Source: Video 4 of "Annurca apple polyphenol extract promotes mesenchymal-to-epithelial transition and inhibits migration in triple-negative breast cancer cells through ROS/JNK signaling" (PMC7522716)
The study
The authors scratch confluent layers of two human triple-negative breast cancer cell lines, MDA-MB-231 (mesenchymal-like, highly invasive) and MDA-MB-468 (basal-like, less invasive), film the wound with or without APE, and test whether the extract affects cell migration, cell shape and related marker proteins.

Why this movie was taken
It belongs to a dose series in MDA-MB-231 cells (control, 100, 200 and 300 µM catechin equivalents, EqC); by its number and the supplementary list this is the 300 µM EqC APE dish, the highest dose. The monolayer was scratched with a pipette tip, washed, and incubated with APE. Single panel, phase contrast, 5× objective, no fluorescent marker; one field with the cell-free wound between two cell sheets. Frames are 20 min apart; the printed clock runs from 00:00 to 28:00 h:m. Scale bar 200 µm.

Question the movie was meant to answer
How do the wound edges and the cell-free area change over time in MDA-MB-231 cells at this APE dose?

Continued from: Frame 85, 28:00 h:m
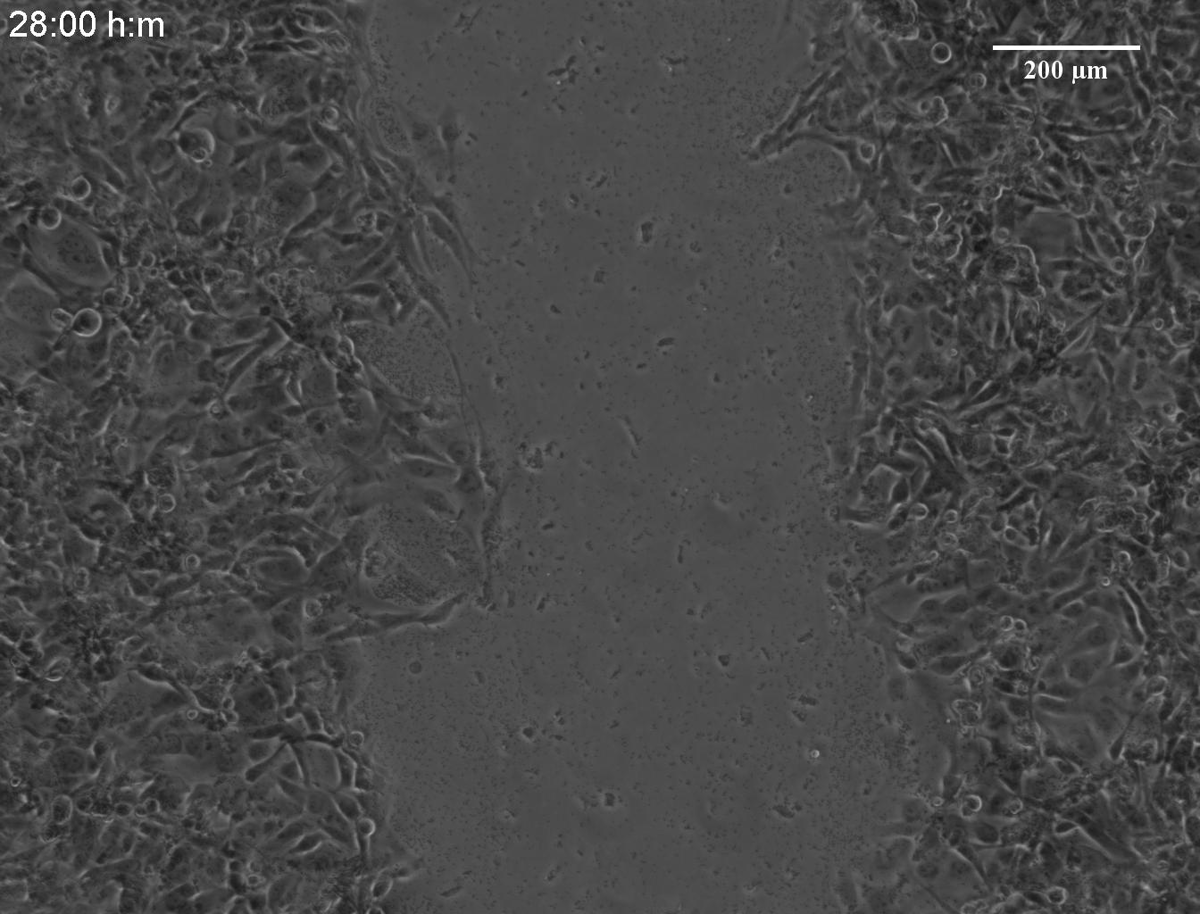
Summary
Scratching freed MDA-MB-231 edge cells from contact on one side, and both sheets responded by polarising and crawling inward. Little moved for 40 minutes, but tapered cells pointed into the wound by 02:20. Followers then elongated behind the leaders, and the mean gap fell from about 940 µm to 730 µm by 08:00 and 575 µm by 16:00. The sheets stayed loosely connected, and few cells left them.

Cells also divided at the wound edge: about seven likely divisions are visible there between 08:40 and 22:20, most taking 40 to 60 minutes from rounding to splitting, and daughters often spread straight into the front. From about 15:00, many edge cells turned along the border, and protrusions often extended and withdrew. Net closure became small, leaving a mean gap of about 510 µm at 28:00, about 400 µm between the nearest tips. Crawling needs actin-driven protrusion, lasting adhesion and rear contraction. The cells could still protrude, so persistence or grip probably limited progress, although neither was measured. Some single round cells probably died or were loosely attached, but neither sheet detached, so mass cell loss does not explain the open wound.

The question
At 300 µM EqC, both edges advance unevenly, then largely remodel in place. The cell-free area falls from about 1.17 to 0.64 mm², roughly 46%, and about four fifths of that loss comes before 15:00, as 00:00, 08:40, 14:20, 21:00 and 28:00 show.

The companion films help to judge the extract. Untreated cells close a gap of about 500 µm by about 24:00; the 100 µM dish nearly closes one of about 750 µm; the 200 µM dish goes from about 950 to 425 µm. In the first 8 h, mean width falls by a similar 200 to 290 µm in all four dishes, so the initial response at 300 µM is not clearly slower than control. After 16:00 the 300 µM gap loses only about 60 µm, against roughly 125 µm at 200 µM and 215 µm at 100 µM. Loss of sustained advance, rather than failure to start, is what sets this dish apart. Because starting gaps differ up to twofold, percent closure alone would exaggerate the early difference. One field per dose gives no replicate variation, and crawling cannot be fully separated from spreading, division or scattered death.

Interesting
1. Stalled tips often sit on floor residue: the left-hand leader's, the slender cell's from about 16:20, and the upper right-hand process's from 20:00, which left a thread to the residue when it withdrew at 23:20 and re-extended along it. A 105 µm spindle in the gap also lay still for ten hours and swung only after a sheet cell touched it. I am confident of the contacts, not that they cause stalling. Washing the wound clean, and adhesion imaging, would test it.

2. Fine dark grains cover the wound floor already at 00:00, and in the opening frames they are scarce in the control and more numerous at each higher dose. That order suggests extract-related precipitate more than material left by migrating cells; hydrolysable tannins, for example, precipitate serum albumin (PMC9585579), though apple polyphenols differ. Focus affects grain contrast, and debris from scratching could differ between dishes. Cell-free dishes with APE and medium would separate these.

3. Leaders lie along the edge and nearly enclose empty recesses (21:00, 28:00). Edge tension, contact guidance or poor front-rear polarity could cause this, but edge cells in the control and 100 µM dishes also align along their gaps late in closure, so it is not peculiar to this dose. Actin and phospho-myosin imaging and laser cutting of the edge would test the tension idea.

